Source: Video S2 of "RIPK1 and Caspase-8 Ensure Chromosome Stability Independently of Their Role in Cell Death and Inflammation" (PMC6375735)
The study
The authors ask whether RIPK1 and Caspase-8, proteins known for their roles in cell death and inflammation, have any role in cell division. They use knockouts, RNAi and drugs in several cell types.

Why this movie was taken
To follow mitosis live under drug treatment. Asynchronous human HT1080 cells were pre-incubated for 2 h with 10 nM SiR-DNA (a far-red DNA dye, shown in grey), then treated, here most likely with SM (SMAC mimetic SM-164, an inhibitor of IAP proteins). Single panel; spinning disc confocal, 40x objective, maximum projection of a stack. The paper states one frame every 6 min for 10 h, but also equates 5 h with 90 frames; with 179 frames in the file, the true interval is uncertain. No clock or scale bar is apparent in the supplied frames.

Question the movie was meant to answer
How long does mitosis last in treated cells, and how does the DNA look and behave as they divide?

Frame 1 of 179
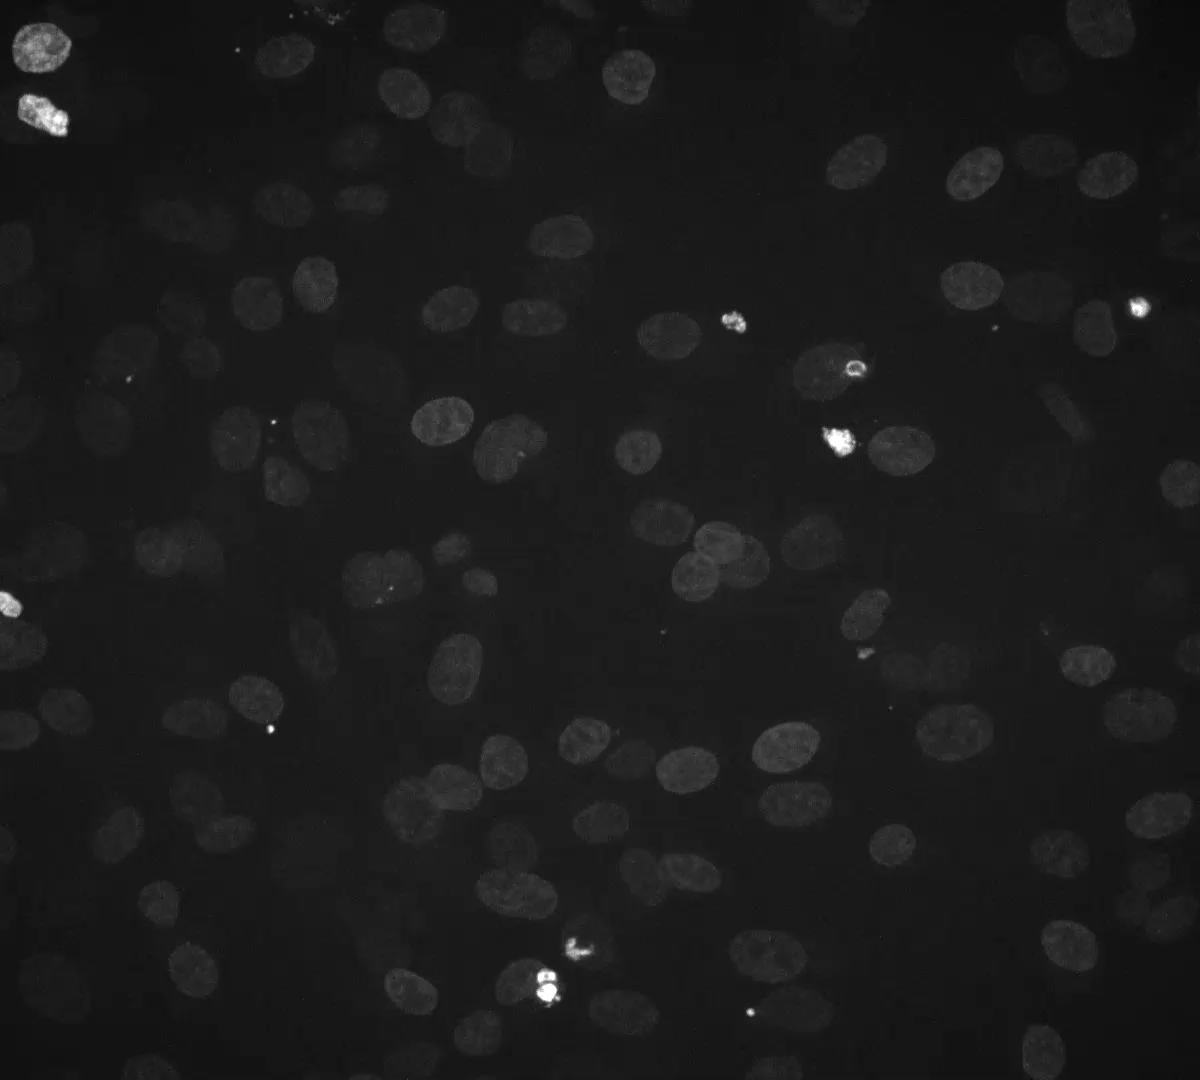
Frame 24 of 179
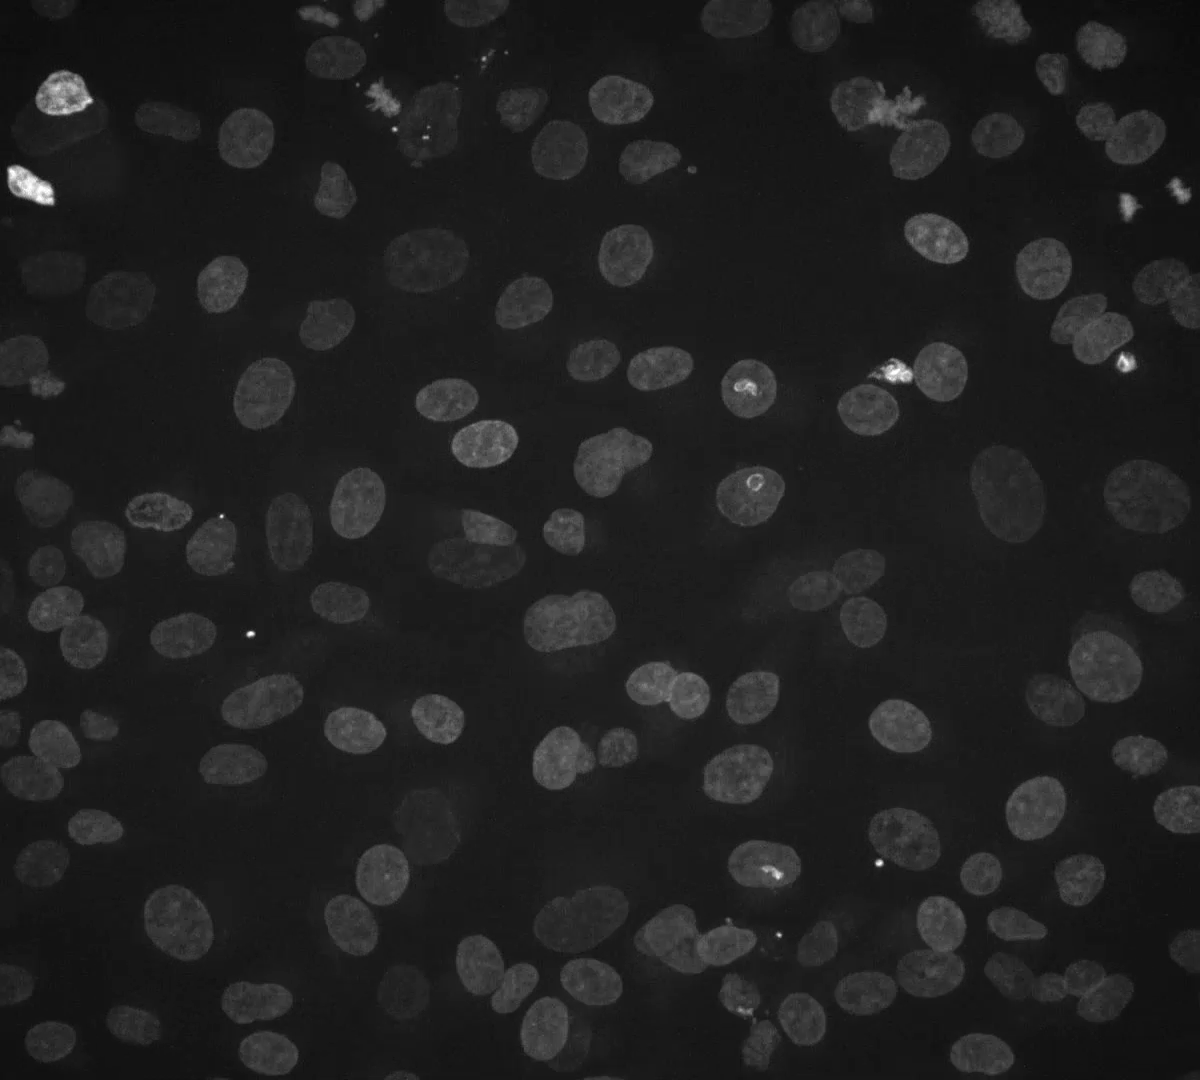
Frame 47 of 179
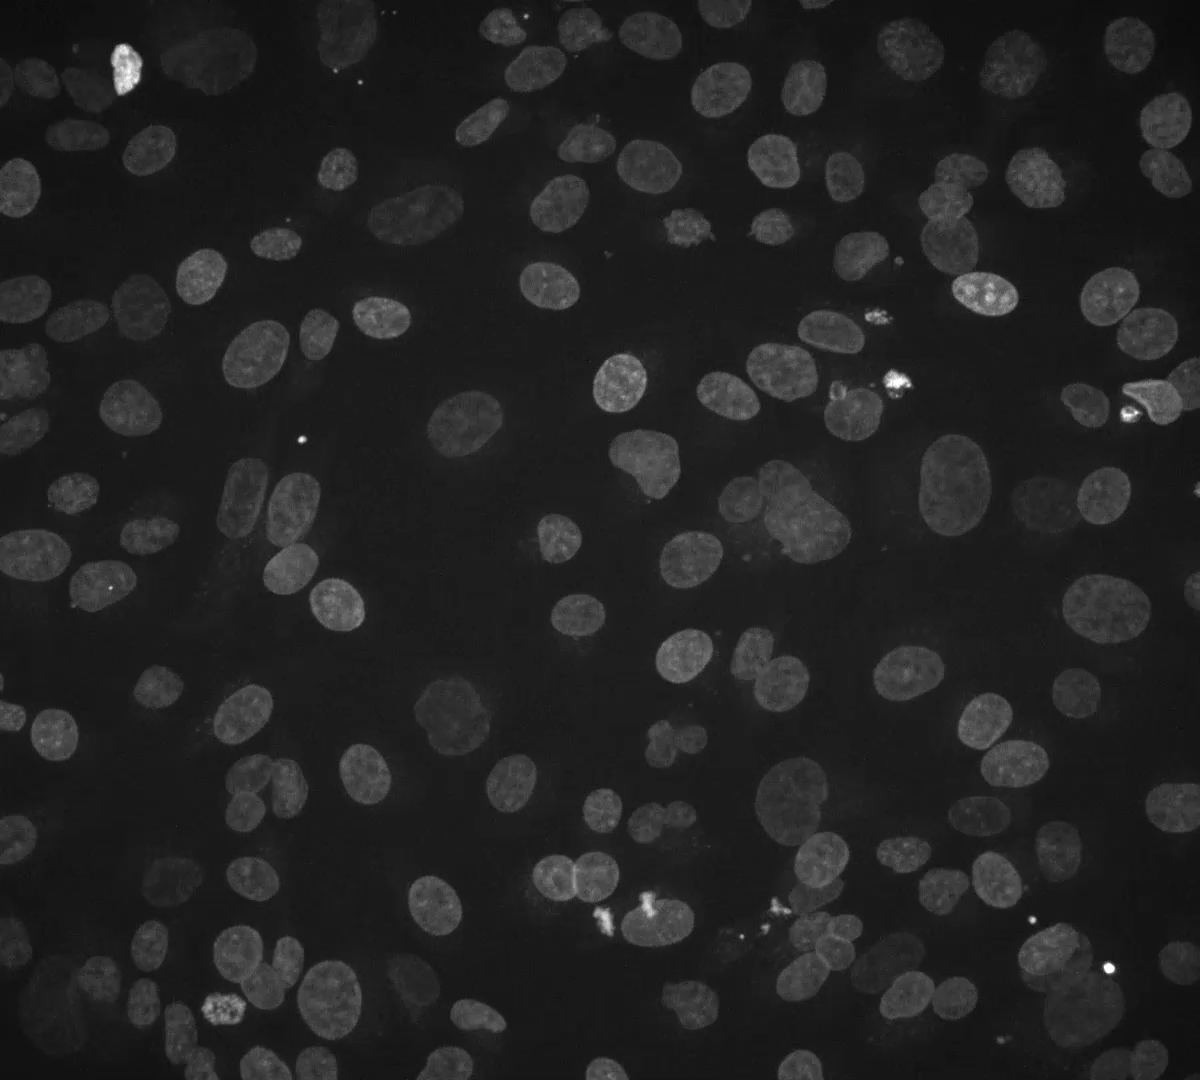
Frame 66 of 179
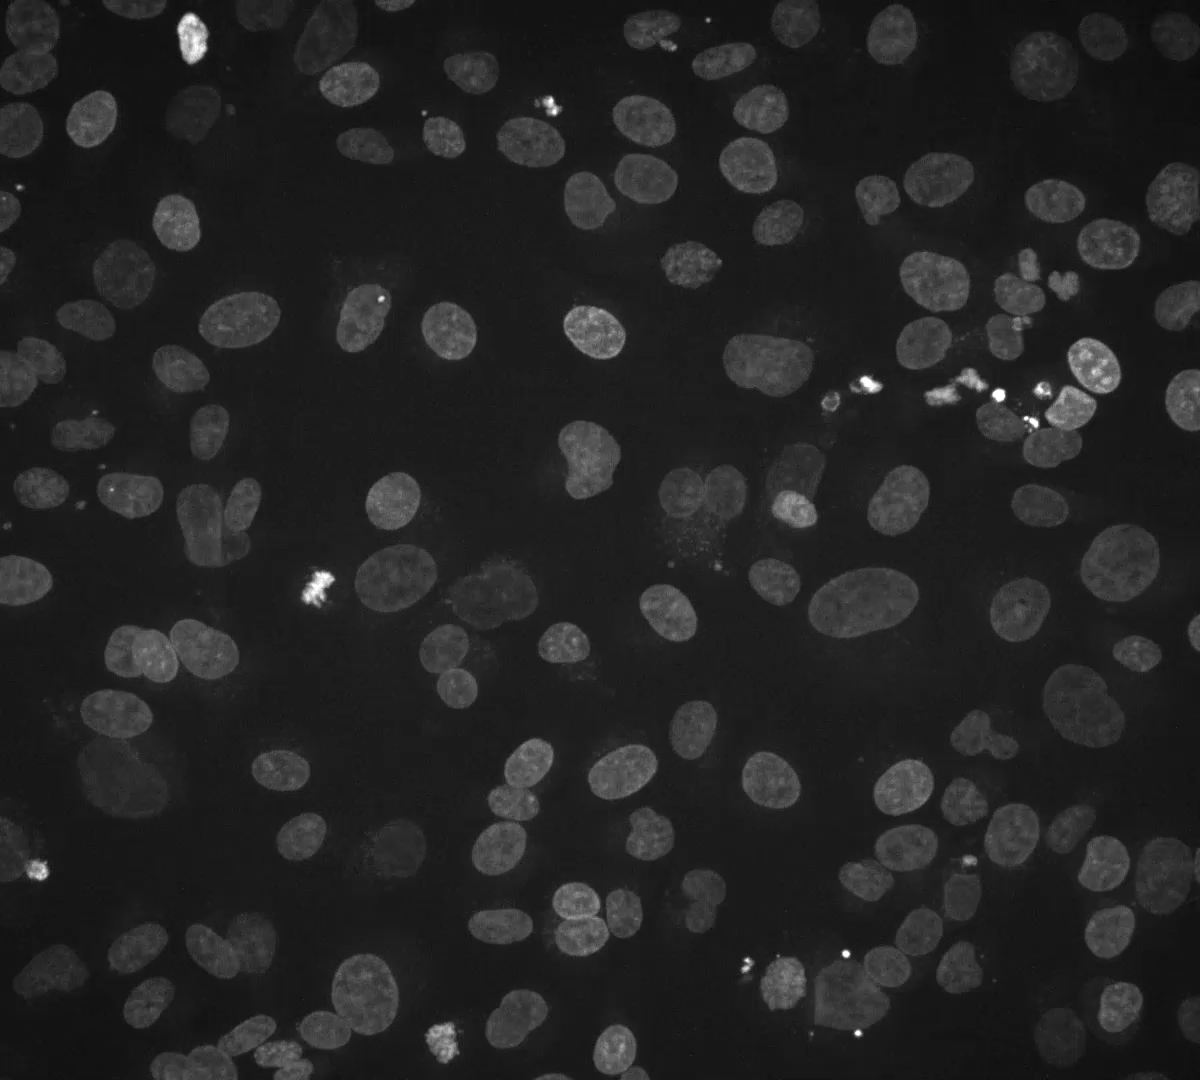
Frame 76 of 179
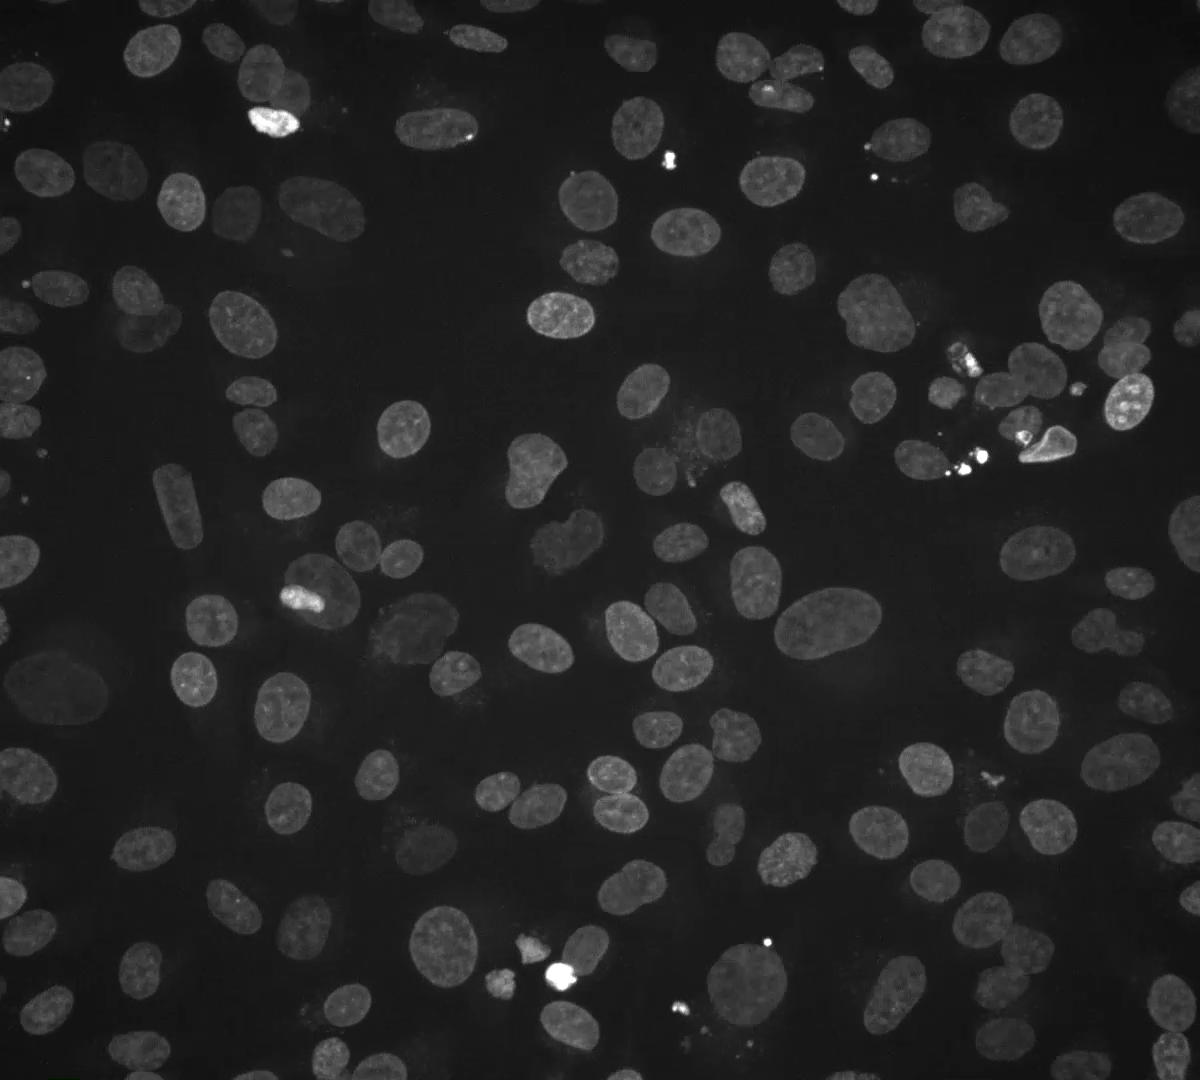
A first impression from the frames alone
Mitotic outcome appears to deteriorate during the film while entry continues. SEEN: nearly all resolved divisions in the notes fall before frame 92, typically with separation 4-11 frames after condensation. Later entries at 96, 109, 133, 137, 150, 155 and 159 mostly stay condensed or collapse undivided; the anaphase at 126 is bridged. Interphase dye signal rises early. KNOWN: SiR-DNA with light can entangle chromosomes and induce bridges (PMC10509460, cited in the notes). INFERENCE: a cumulative hazard fits better than an all-or-none block present from the start. It could be dye loading, light dose, slowly developing IAP loss, or damage acquired in the previous S phase. A pooled mean of mitotic duration would hide the change and would also omit cells that never divide. The track sample is selective.

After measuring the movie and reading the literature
Cell divisions increasingly fail as filming goes on
In this film 29 of 31 cells that began dividing before frame 92 succeeded but only 1 of 11 that began later did, and smaller numbers in the control films lean the same way, which suggests, but does not prove, harm from the dye and imaging light.

What could not be tested comes first. These films contain no undyed, unlit or low-light arm and no marker of DNA damage, so the cause of the decline is inferred. There is one field per condition, and the condition labels rest on file order.

What is seen is solid in the main film. Candidates from all three films were shuffled and scored without film name or frame number, followed by a sweep for missed events; ambiguous cases were settled unblinded. Before frame 92, 29 of 31 cells that entered mitosis divided. After it, 1 of 11 did, through a bridged anaphase at frame 126. The other ten stayed condensed or decondensed as a single nucleus. Using only codes given before unblinding, or giving every unscored event to the opposite side, the contrast remains (p=2e-6 and p=3e-4). Two refinements: failures begin near frame 52, and entries fall from 30 in the first half to 12 in the second.

The control films lean the same way but are small. Pooled, 0 of 14 entries before frame 50 failed and 7 of 13 later ones did (p=0.002); at the first reader's frame 92 the pooled difference is not significant (p=0.29). The DMSO film alone is not significant, and three of its five late entries divided normally. Among cells that do divide, time to anaphase lengthens in all three films.

Accumulated dye and light damage is the best inference. Dye signal rises early in every film, and in the main film the failing cells were brighter beforehand, even allowing for entry time, though that test was post hoc and has 21 cells. Known precedents are longer mitosis in later-entering cells under strong light (PMC10620154), bridges from SiR-DNA (PMC10509460) and reduced entry (PMC5962532). Culture decline is not excluded. The drug may add to the hazard: late failure was 10 of 11 with SM and 2 of 5 with DMSO (p=0.06). Early in the films SM was not worse.

The paper considered only the first 90 frames, without a reason in the passages read, and Figure 5A measures time to anaphase, which undivided cells cannot have. Figures 5 and S5 show no analysis by entry time. Most of the collapse therefore lies outside its analysis, though the first failures and bridges fall inside it. I did not grade misalignment and do not challenge Figure 5B or the fixed-cell data. New is only the endpoint: late entrants that never divide, in this cell line. The practical lesson is to count undivided cells and plot outcome against entry time.

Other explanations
1. SM adds to a shared hazard: about 25%, compatible with the main explanation. For: late failure 10 of 11 in SM against 2 of 5 in DMSO (p=0.06). Against: in the first 90 frames failure plus bridges is 3 of 30 in SM, 3 of 10 in DMSO (p=0.15), 5 of 10 in SM+RIPK1i (p=0.015 against SM). One field per arm; cell density and dye signal differ.

2. SM or IAP loss alone: about 7%. Against: failures in DMSO and in SM+RIPK1i. The drug label itself rests on file order.

3. General culture decline unrelated to light: about 20%. For: shared decline, falling entry. Against: most interphase cells stay intact; 3 late DMSO entries divide. Needs an unlit arm.

4. Scoring or selection artefact: about 3% for the main movie, given the pre-unblinding codes and worst case; higher for the small movies, where one DMSO arrested cell was tracked as several before merging.

5. All-or-none block from the start: not supported; 20 of 20 scored main-movie entries before frame 50 divided.

6. Damage from the preceding S phase: compatible, not tested.

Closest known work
Nearest: PMC10620154 (passages opened). Same: cells entering mitosis later in a film take longer, attributed to light. Differs: RPE1 at high illumination; endpoint is duration. Left as new: an entry-time change from dividing to not dividing, in HT1080 with SiR-DNA.

PMC10509460 (passages opened). Same: SiR-DNA, spinning disc, light- and dose-dependent bridges (15-21% at 20 nM, 2 h). Differs: four other cell lines; early mitosis normal; here many cells never separate.

PMC5962532 (passages opened). Same: fewer entries. Differs: 0.25-1 uM, mitosis duration unchanged.

PMC6375735: the source of these films.

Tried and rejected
First candidate set discarded: tracks were lost when cells moved 10-25 pixels per frame; relinked with local tracking (a check gave no output). Several apparent arrested cells in the DMSO movie were one wandering cell and were merged. Measurements against the reading: DMSO outcome trend not significant; the frame-92 cut not significant in either other movie or pooled (p=0.29); late DMSO divisions 3 of 5; SM not worse than the others early. Minutes were not used because the paper is inconsistent.

